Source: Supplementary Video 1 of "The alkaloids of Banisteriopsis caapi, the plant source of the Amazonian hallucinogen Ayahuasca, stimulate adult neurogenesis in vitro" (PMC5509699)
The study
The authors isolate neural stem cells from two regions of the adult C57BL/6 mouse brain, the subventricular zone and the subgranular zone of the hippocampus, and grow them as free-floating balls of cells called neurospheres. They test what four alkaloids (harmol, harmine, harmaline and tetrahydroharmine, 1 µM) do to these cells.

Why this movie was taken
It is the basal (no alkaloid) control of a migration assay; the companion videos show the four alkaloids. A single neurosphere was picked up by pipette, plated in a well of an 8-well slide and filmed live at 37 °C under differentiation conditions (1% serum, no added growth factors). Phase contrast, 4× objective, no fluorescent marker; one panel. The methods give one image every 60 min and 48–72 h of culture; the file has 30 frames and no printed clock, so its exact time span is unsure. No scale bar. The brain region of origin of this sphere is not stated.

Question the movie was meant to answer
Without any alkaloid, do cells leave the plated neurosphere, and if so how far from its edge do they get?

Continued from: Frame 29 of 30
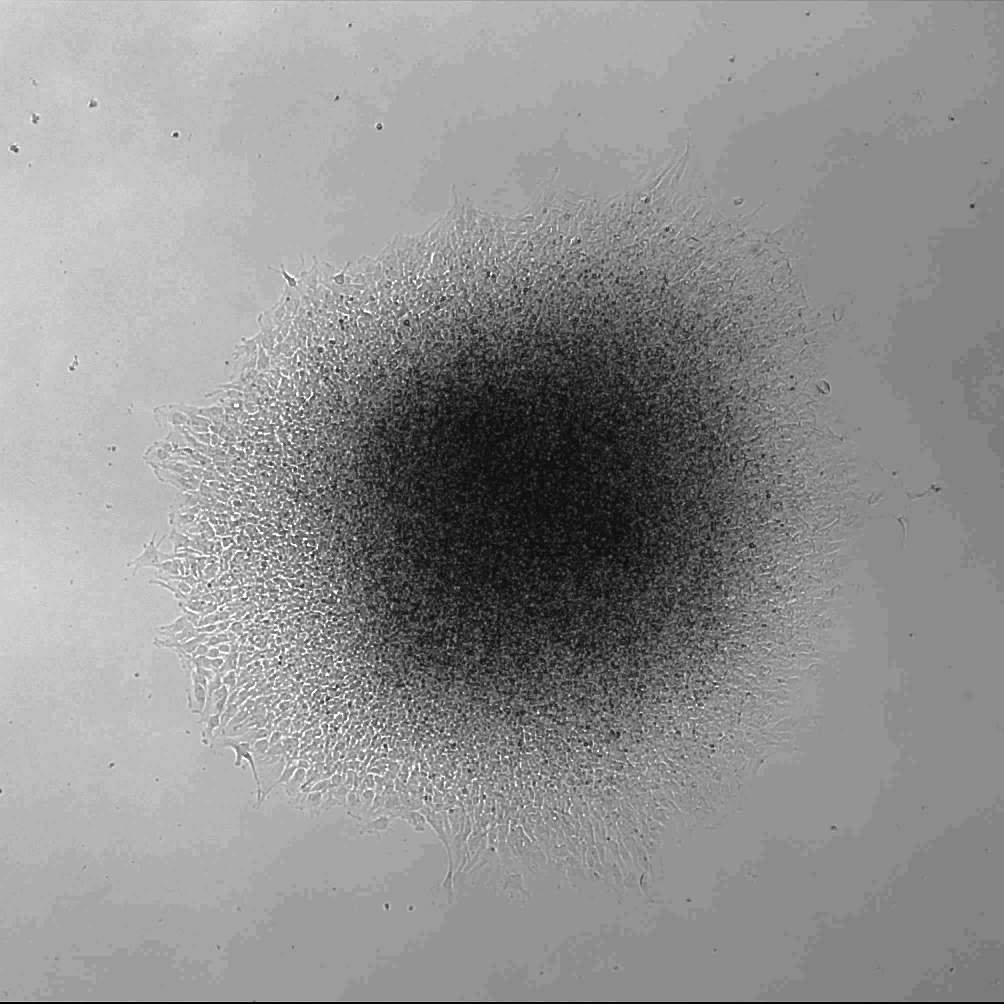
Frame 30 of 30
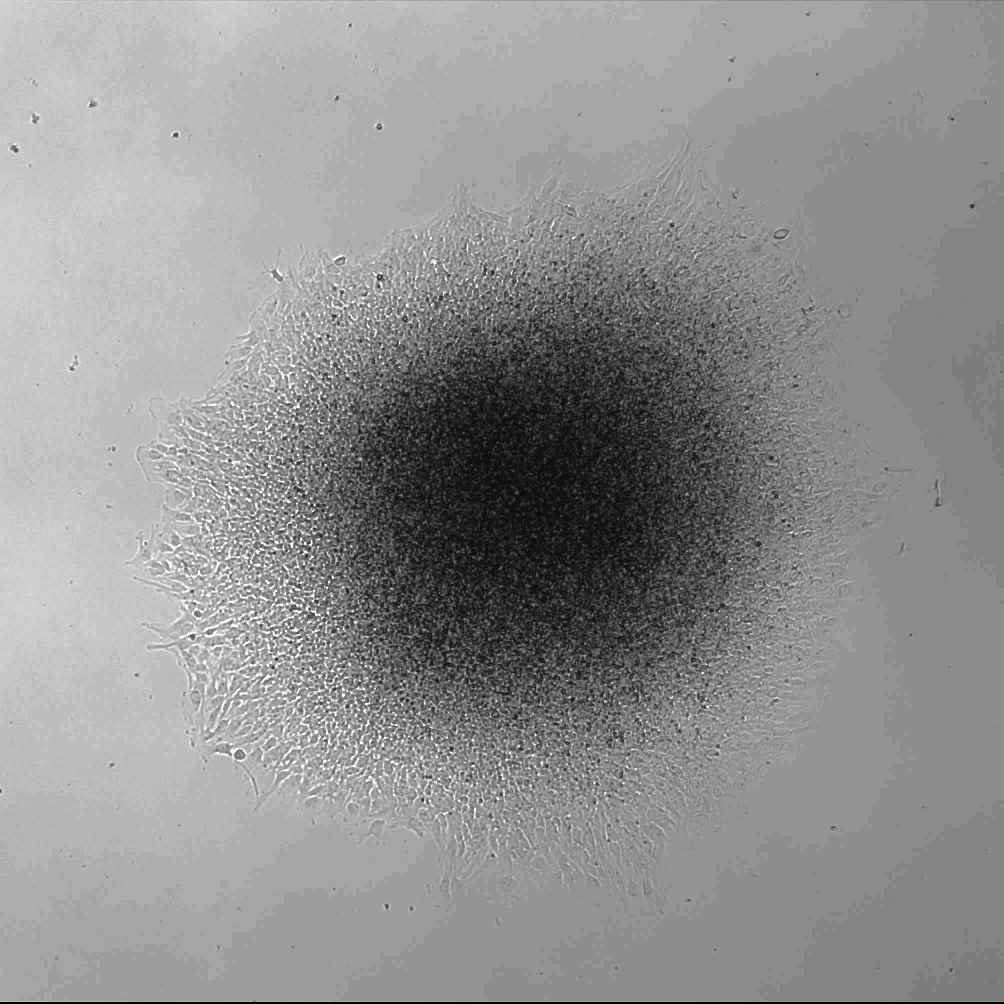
The neurosphere is still spreading as a connected sheet when the movie ends. In this single step its margin creeps outward by only a few percent of its width, and its core stays stacked, so collective spreading has neither finished nor given way to scattering. At the left, several rim cells push out slender, pointed processes, and the sheet closes around the branched cell until it can hardly be told from its neighbours. Its brief separation therefore did not become escape.

Individual cells change shape faster than the sheet moves. The upper-left stray crawls or is pushed slightly outward, and its neighbour becomes rounded. A round body appears beside the lower-left long-process cell, perhaps a cell rounding for division or dying. Off the right flank, the two separate cells reshape and reorient but gain little distance. A thin, straight structure now lies between them and the rim, either a third cell or a long process; its origin is unresolved.

Over the movie the sphere widens roughly threefold, probably by integrin-based traction with cell–cell contacts retained. The farthest of these free cells lies only about a quarter of the sheet's radius beyond its edge, and none has a proven origin inside the sphere.

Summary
A neurosphere holds its cells together by cell–cell adhesion. Once it is on a floor in serum without added growth factors, its outer cells can grip the floor, probably through integrins, and pull outward with actomyosin. Frame 1 shows a compact, opaque ball. By frame 5 it is flattening, and by frame 9 its rim is a fringe of short processes. The darkest core has almost gone by frame 13, the thick mound around it widens until about frame 18 and then shrinks, and the rim becomes a thin mesh, so upper cells probably feed the sheet. From frame 21, pointed groups lead on the left and lagging stretches catch up; by frames 29–30 many rim cells are elongated radially. Along the way the rim gathers up strays and debris that lay ahead of it (frames 12–23). Width grows about 1.6-fold by frame 9, 2.2-fold by frame 17, 2.9-fold by frame 25 and 3.2-fold by frame 30. The sheet never breaks up, and the core is still stacked at the end. The movie spans about 29 hours if frames are hourly, or up to 48–72 hours if they cover the whole culture.

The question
Partly answered. Without alkaloid, cells do move out of the original sphere, but mostly as a connected sheet. Comparing frames 1 and 30, the outer margin advances about 1.1 starting diameters beyond the original edge; frames 9, 17 and 25 show this building steadily. If leaving means detaching, lasting departure is not proven. One branched cell, probably from the sheet, stands clear of the left rim in frame 27 and is rejoined by frames 28–30. The upper-left strays of frames 9–17 cannot be traced to an origin, and the right-flank cell lay outside from frame 1. The farthest of the cells followed here lies about a quarter of the sheet's radius beyond its edge in frames 29–30. Absolute distance needs a scale bar. The distance also depends on whether it is measured from the original edge, the core or the current rim. One sphere cannot show how typical this is, or any alkaloid effect.

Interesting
1. The margin advances at nearly constant speed from frame 5 on (frames 5–9, 9–17, 17–25, 25–30), after a slow first step and a brief faster phase, although area grows about tenfold over the movie. In human neurospheres, migration slows after the first day (PMC8915868). Rim traction, rather than cell supply, may set the pace. The steady speed is fairly certain, the cause is not. Blocking division or inhibiting myosin II, with 3D imaging of thickness, would test it.

2. Outgrowths do not become escape routes: the right-flank spurs are absorbed by frames 17–21, and the branched cell at the left separates only briefly before the rim catches it. Retained cadherin contacts could explain this, or neighbours simply catching up. I am confident of the absorption, less so of the mechanism. Blocking N-cadherin while tracking sparsely labelled cells would distinguish these.

3. A separate right-flank cell is rounded in frames 25–26, and two bodies lie there by frame 27, both with processes by frame 29. This could be division continuing without added growth factors. Confidence is moderate: the nearest rim cell stays in place, but a small body accompanied this cell earlier and may simply have parted from it. Faster imaging with a nuclear reporter, then EdU and lineage-marker staining, would test it.

